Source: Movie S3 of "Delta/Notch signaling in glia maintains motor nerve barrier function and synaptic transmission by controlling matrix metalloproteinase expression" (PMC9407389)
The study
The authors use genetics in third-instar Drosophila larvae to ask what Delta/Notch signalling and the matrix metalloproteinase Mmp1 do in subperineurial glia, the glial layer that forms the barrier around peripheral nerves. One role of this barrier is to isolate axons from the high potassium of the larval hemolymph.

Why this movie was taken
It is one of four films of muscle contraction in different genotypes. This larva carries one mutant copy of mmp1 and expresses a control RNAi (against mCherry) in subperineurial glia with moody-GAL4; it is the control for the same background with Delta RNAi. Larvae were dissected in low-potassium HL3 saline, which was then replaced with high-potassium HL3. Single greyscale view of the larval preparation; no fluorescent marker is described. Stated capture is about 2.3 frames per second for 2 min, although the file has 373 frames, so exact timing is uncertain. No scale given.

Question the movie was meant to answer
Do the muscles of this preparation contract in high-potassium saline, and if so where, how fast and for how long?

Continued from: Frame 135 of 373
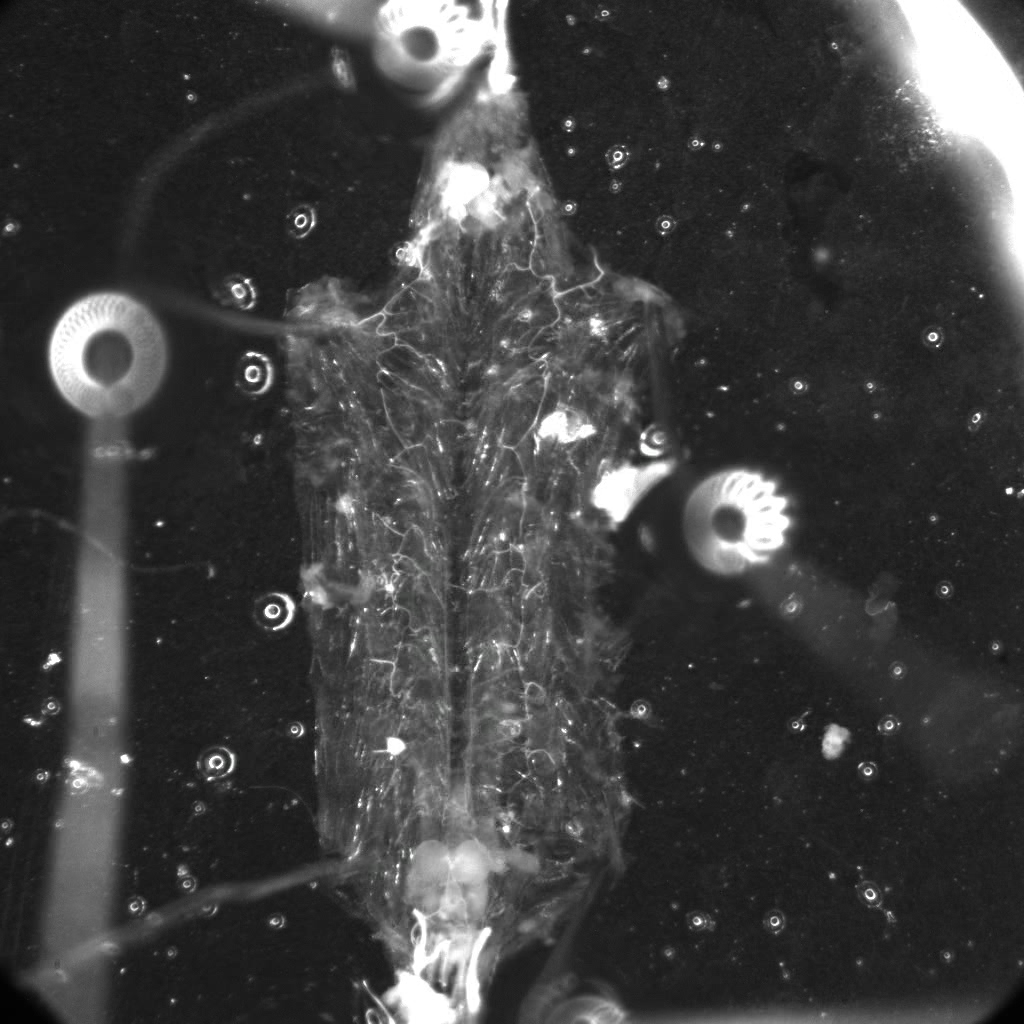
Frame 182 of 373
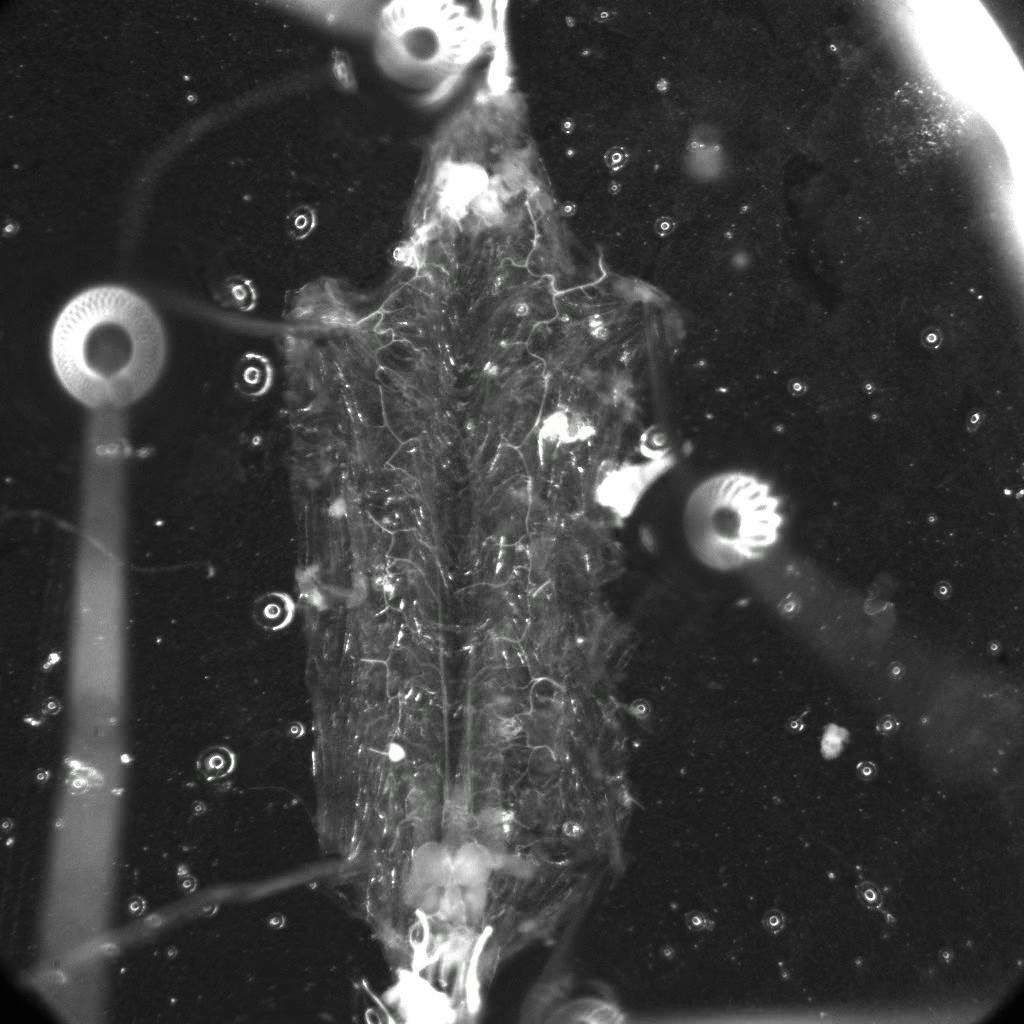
The muscles now contract in repeated swings while the body wall stays shortened, for about 20 more seconds at the stated rate. The mid-body is pulled tailward, headward, tailward and headward again, each swing covering 2-3% of the distance between the posterior clump and the landmark near the brain, with successive headward peaks about 9 seconds apart. Particles beside the body do not move. The activity then fades, and the last 2 seconds are nearly still.

In the second cycle the two flanks differ. On the clump-bearing flank the tailward shift happens almost at once along the body. On the opposite flank it starts nearer the brain and passes toward the tail over about 1.4 seconds, as expected if a contraction travels tailward through successive hemisegments. Late in the interval the landmark near the brain eases back by about 1%, a slight local lengthening.

The setting of a slow, held tension under rhythmic pulls argues against a single potassium contracture. Waves of this kind come from motor circuits in the nerve cord: in isolated larval nervous systems, motor neuron waves run both headward and tailward and are often asymmetric (PMC4637366). Continued rhythm would therefore mean that axons still conduct behind sealed glia, although nerve activity was not recorded.

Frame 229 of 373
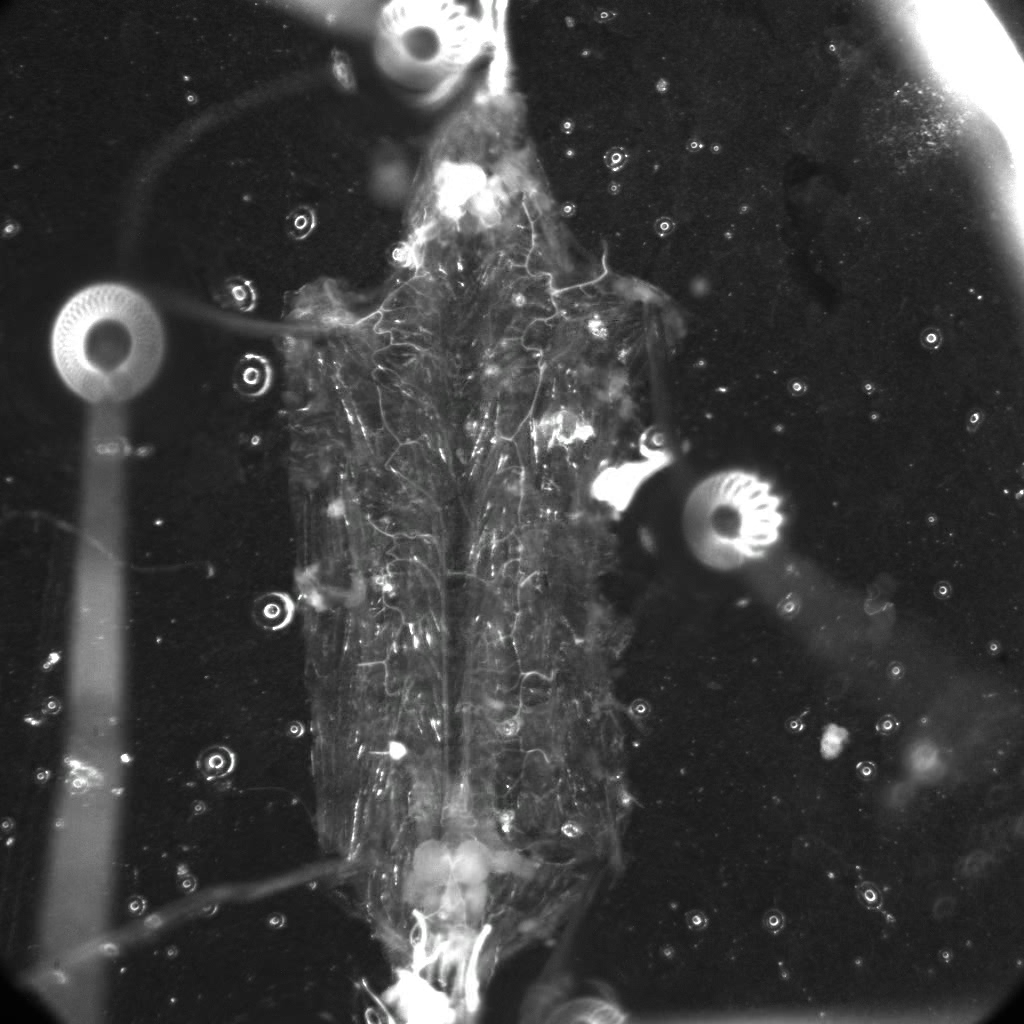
The muscles pause, then resume their rhythm, within the shortened body wall over roughly 20 more seconds at the stated rate. For the first 3 seconds the fibres barely move. Both flanks then jerk headward, and the mid-body swings tailward, headward and tailward again, each time by 3-4% of the distance between the posterior clump and the landmark near the brain. The two tailward extremes come about 9 seconds apart. Resting particles do not move, so the pause and the restart both belong to the muscles.

In the second tailward swing the opposite flank again leads near the brain, and the shift passes toward the tail in about 1 second, while the clump-bearing flank moves nearly together. That clump spreads and compacts as its flank works, and its tracheal trunk lies 2-3% of body width closer to the midline at the end.

A pause followed by a synchronous restart is hard to get from steadily depolarised muscle and is typical of bouts of motor output. It would fit motor axons still firing behind sealed glia. Muscle excitability or unevenly moving potassium could contribute, so axonal firing remains inferred.

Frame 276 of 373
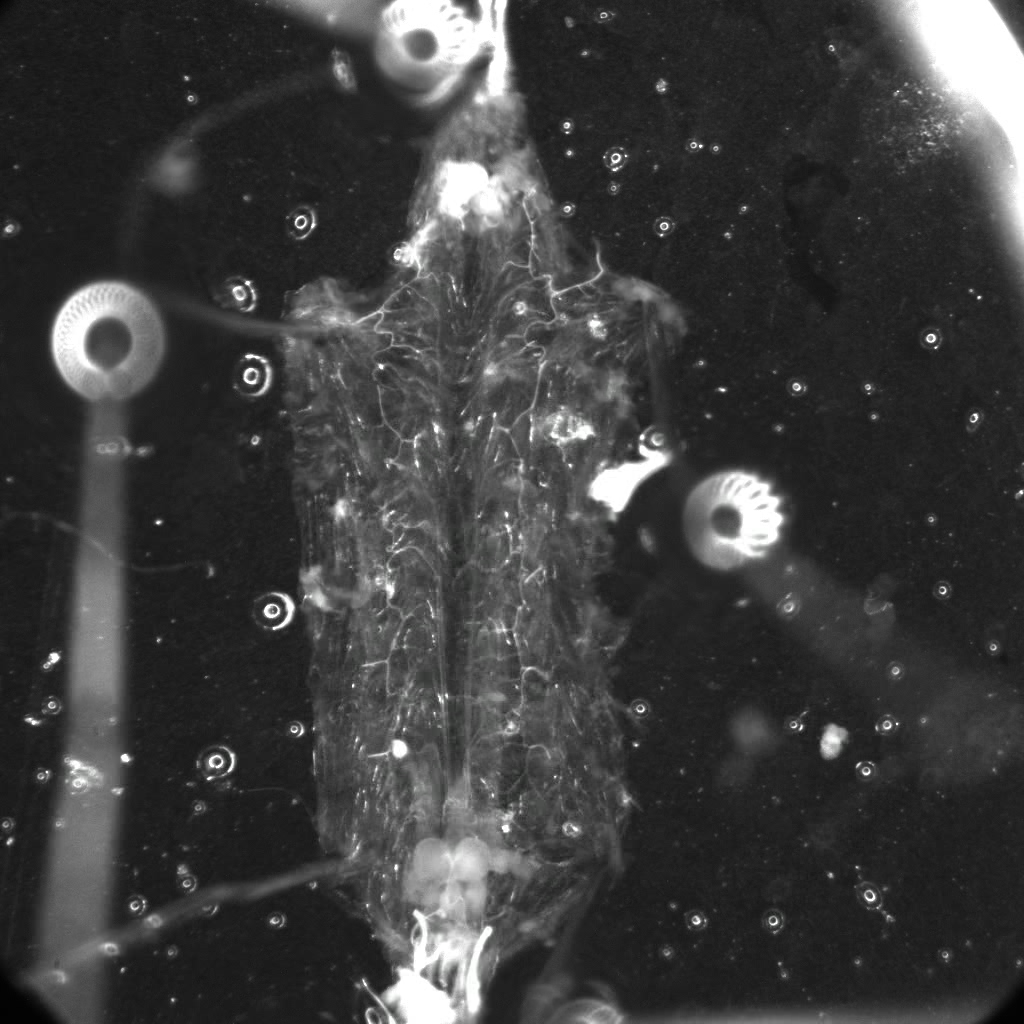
The muscles keep up their rhythm and make their largest swing so far, over roughly 20 more seconds at the stated rate. The mid-body moves headward and stays there for about 5 seconds, is pulled sharply tailward, swings headward again and starts tailward once more as the interval ends. The largest excursion covers about 5% of the distance between the posterior clump and the landmark near the brain. That landmark is itself carried headward by about 2% early on and then back tailward, so the overall shortening eases and recovers. Resting particles stay fixed.

Twice, on the flank opposite the mid-body clump, the tailward pull begins near the brain and travels toward the tail in about 1.4 seconds. The clump-bearing flank moves almost as one each time. Repeated travel in the same direction is the pattern of a backward wave, weighted to one side.

The successive tailward pulls come about 10 seconds apart. In isolated larval nervous systems, backward motor waves repeat about every 6 seconds and forward ones about every 8 (PMC4637366), so this is a plausible pace for nerve-cord output at room saline conditions or slower. It strengthens the case that axons still conduct behind sealed glia, though muscle-generated oscillation is not formally excluded.

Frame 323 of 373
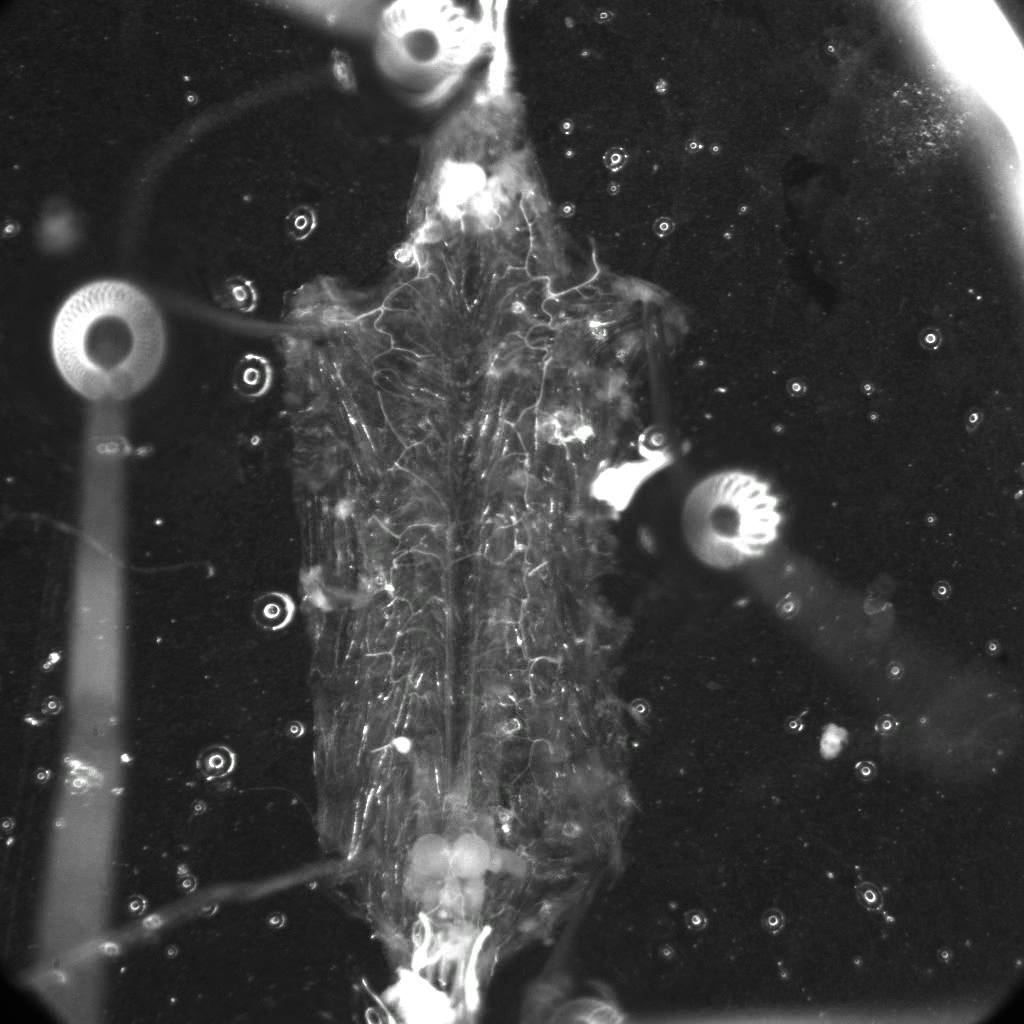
The muscles go through another strong cycle, and for a moment one flank regains almost its resting length. The mid-body reaches its tailward extreme within 2 seconds, then is driven headward in two quick jerks about 2 seconds apart. The first pulls the clump-bearing flank and the posterior half of the other; the second pulls the part of that other flank near the brain. The landmark near the brain is carried headward by 3-4% of its spacing from the posterior clump, peaking about 9 seconds into the interval, which almost cancels the earlier shortening there. It then returns over some 11 seconds, ending slightly tailward of its start. Particles resting beside the body stay put.

The landmark's return does not mean that all fibres relaxed, because mid-body hemisegments on the same flank are still drawn tailward. Force is being shifted along the body, with fibres near the head shortening or posterior ones yielding, then reversing. By the end, fibre reflections beside the brain line up as long oblique streaks on one flank, so that side is probably under uneven tension.

Stepwise, side-to-side recruitment favours patterned motor drive, as expected if glia still shield axons, over simple potassium contracture. Blurred material is still drifting in the bath, however, and muscle-generated oscillation is not excluded.

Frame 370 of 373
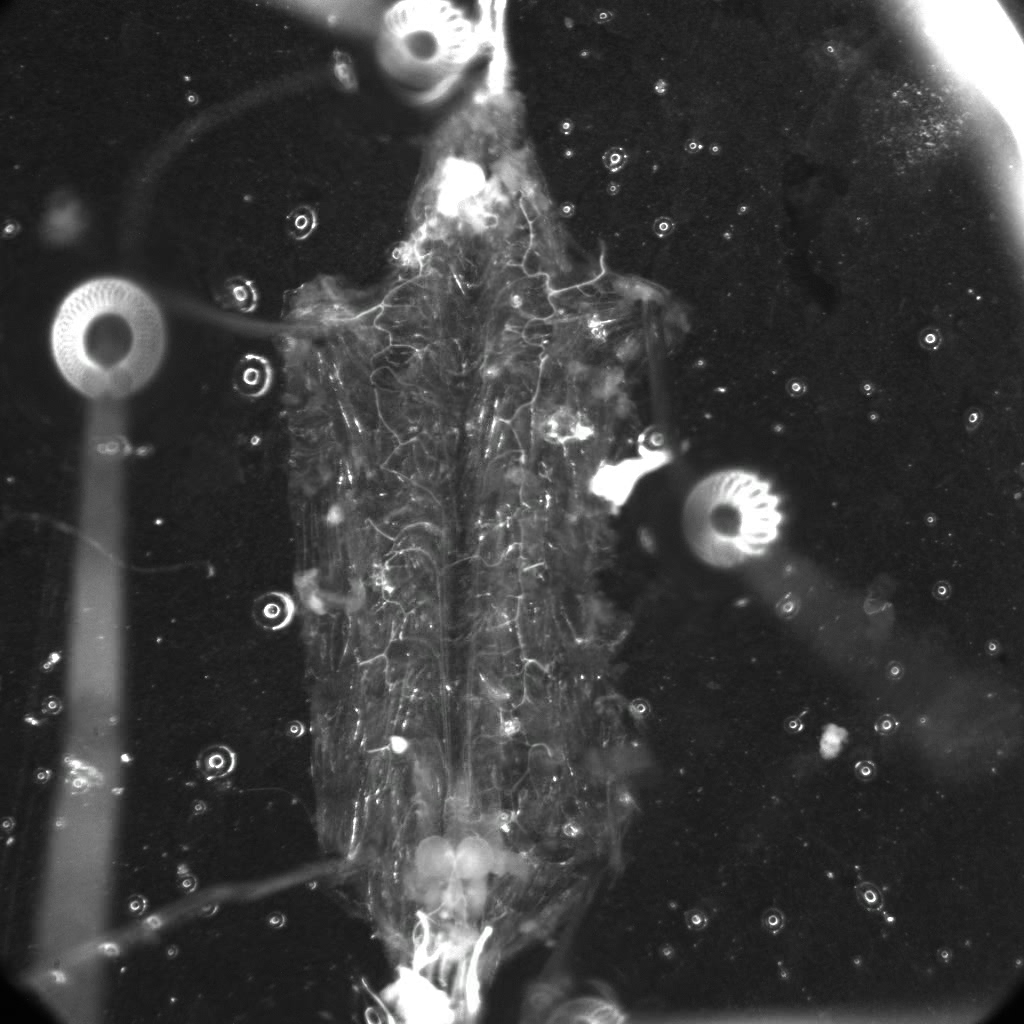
A contraction now appears to travel toward the head on both sides, the reverse of the earlier tailward waves. Early in the interval the headward shift starts in posterior hemisegments and reaches those near the brain about 3 seconds later on one flank and about 1.6 seconds later on the clump-bearing flank. This is the order expected of a forward, crawling-type wave. As it arrives, the landmark near the brain is carried headward by about 2% of its spacing from the posterior clump, peaking about 5 seconds in. The mid-body then snaps back tailward within 2 seconds, and the landmark creeps back over the rest of the interval. Resting particles stay put.

The later activity is weaker: smaller tailward twitches on both flanks, a few seconds apart, and a lull near the end. The oblique fibre streaks beside the brain break up as the wave arrives and only partly re-form, and the body wall is again fully shortened.

In dissected larvae with the nervous system attached, forward and backward waves are both known, forward ones being commoner (PMC3628981). Seeing both directions here makes motor-circuit output through conducting axons, shielded by control glia despite one mutant mmp1 copy, the most economical explanation. Nerve activity was not recorded, so it remains an inference.

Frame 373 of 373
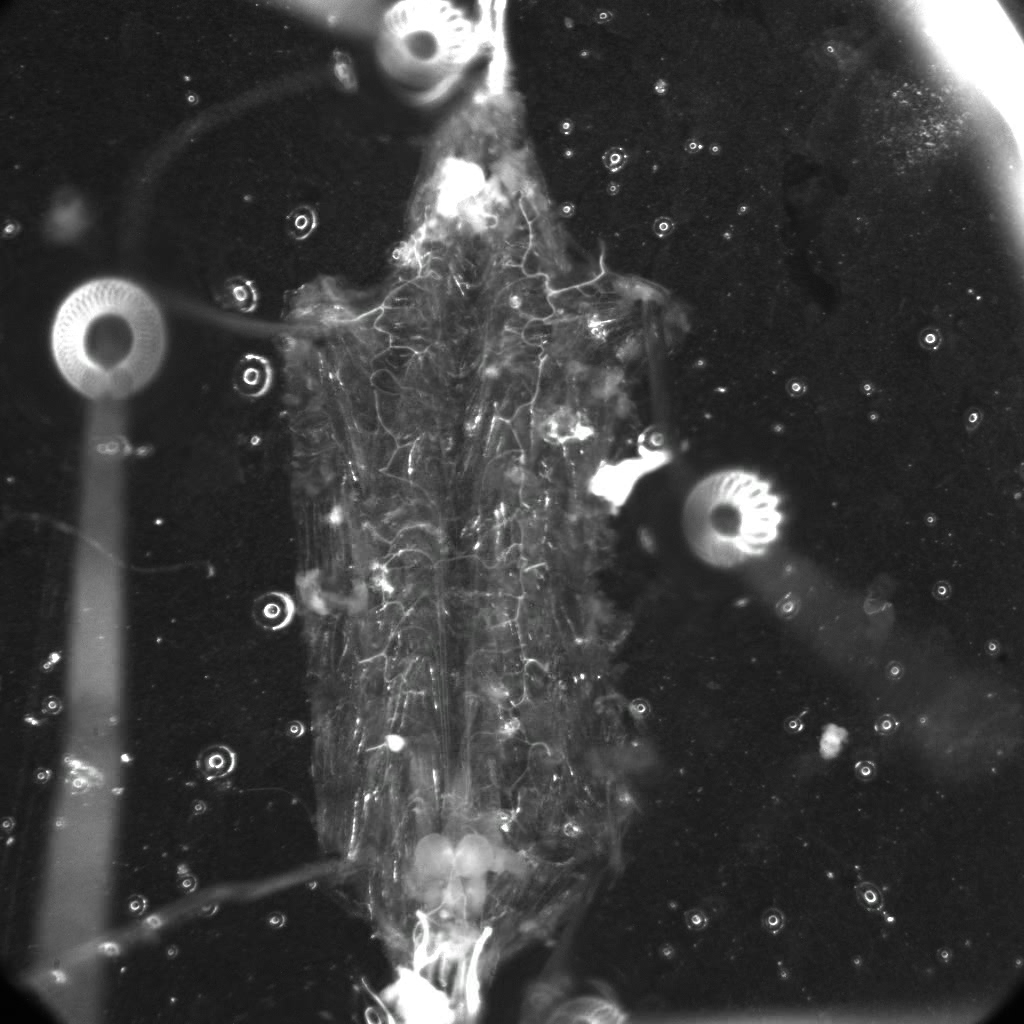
The muscles are still contracting as the film ends, and here they rearrange in little more than a second at the stated rate. Mid-body and more posterior fibres barely change over the first step, then tighten over the next two. Their scattered reflections become oblique streaks on both sides of the midline, tracheal branches bend or fade, and the mid-body flank clump compacts. The landmark near the brain moves tailward by under 0.5% of its spacing from the posterior clump while mid-body spots begin to move headward and resting particles stay fixed, so the shortening is local and partly taken up by neighbouring fibres.

This looks like the start of another pull after the lull just before. It resembles the earlier jerks that opened a new swing, though the film stops before one can develop. Abrupt, local tightening on both sides suits bursts of motor drive better than steady potassium contracture, and would fit control glia still shielding the axons. Muscle-generated twitching remains possible, and the film ends before activity stops, so its full duration is unknown.

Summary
Larval body-wall muscles shorten when motor axons release glutamate at their neuromuscular junctions. Subperineurial glia seal those nerves, so high-potassium saline should reach exposed muscle membrane sooner than axons. Times assume 2.3 frames per second; the whole file then lasts about 162 s, longer than the stated 2 min.

The muscles showed no clear contraction while the old saline was probably withdrawn (0-9 s) or as new fluid flooded over them (about 10-11 s, frames 22-25). One flank began to pull at about 16 s (frame 37). Landmarks near the tail and near the brain then drew together by about 5%, mostly over 10 s, by frame 88 (38 s), with only slow swings on top. At about 57 s (frame 132) both flanks jerked together, and from then on the mid-body swung back and forth in fast, repeated cycles to the end, with one pause (frames 178-189). Tension was mostly held, but one flank briefly regained almost its resting length (frame 297).

Recurring, partly wave-like contraction on both sides fits motor axons still conducting behind working control glia, despite one mutant mmp1 copy. That remains an inference, because neither nerve activity nor potassium was recorded.

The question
Yes, the muscles contract after the probable high-potassium exchange. Contraction involves both flanks, from posterior hemisegments through the mid-body to near the brain, and is largest at mid-body; the ends move little. The first shortening is slow, building over about 10 s. From frame 132, jerks take 1-2 s and swings of 2-5% of body-wall length recur every 8-18 s, often about 9-10 s. On one flank the tailward shift repeatedly passes from near the brain toward the tail in 1-1.5 s (frames 156-165, 217-222, 250-256, 272-278), and once a headward shift passes toward the brain on both flanks (frames 324-336).

Contraction lasts about 145 s at the stated rate (about 108 s if the file spans 2 min) and continues when the film ends. As a comparison, the companion film of Delta RNAi without the mmp1 mutation (Movie S2) shows a similar fluid exchange followed by almost no movement, while the mCherry RNAi control (S1) and the mmp1 heterozygote with Delta RNAi (S4) keep moving. Each is a single larva, but the exchange alone does not make these muscles move.

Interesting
1. Contraction has two phases: a slow pull (frames 37-88), then fast rhythm starting abruptly (frame 132). Direct potassium depolarisation could set the held tension and motor circuits the rhythm, recruited late as potassium or stretch excites them. I am confident of both phases, not of their causes. Cutting the segmental nerves, blocking axonal sodium channels or blocking glutamate receptors during muscle recording would separate them.

2. Waves run both ways, and the tailward ones are clear on only one flank. Isolated larval nervous systems also make forward, backward and left-right asymmetric motor patterns, with cycles of about 6-8 s (PMC4637366), so nerve-cord output is the simplest source; unequal pinning could explain the asymmetry. I am fairly confident of the direction, less so of the asymmetry's cause. Muscle calcium imaging in several preparations would test it.

3. Local pulling starts about 6 s after fluid arrives, and the rhythm about 47 s after. Slow mixing, delayed depolarisation and gradual recruitment of motor circuits are all possible. I am sure of the order, given the uncertain frame rate, but not of the cause. Dye in the saline, potassium electrodes and simultaneous nerve and muscle recording would test this.

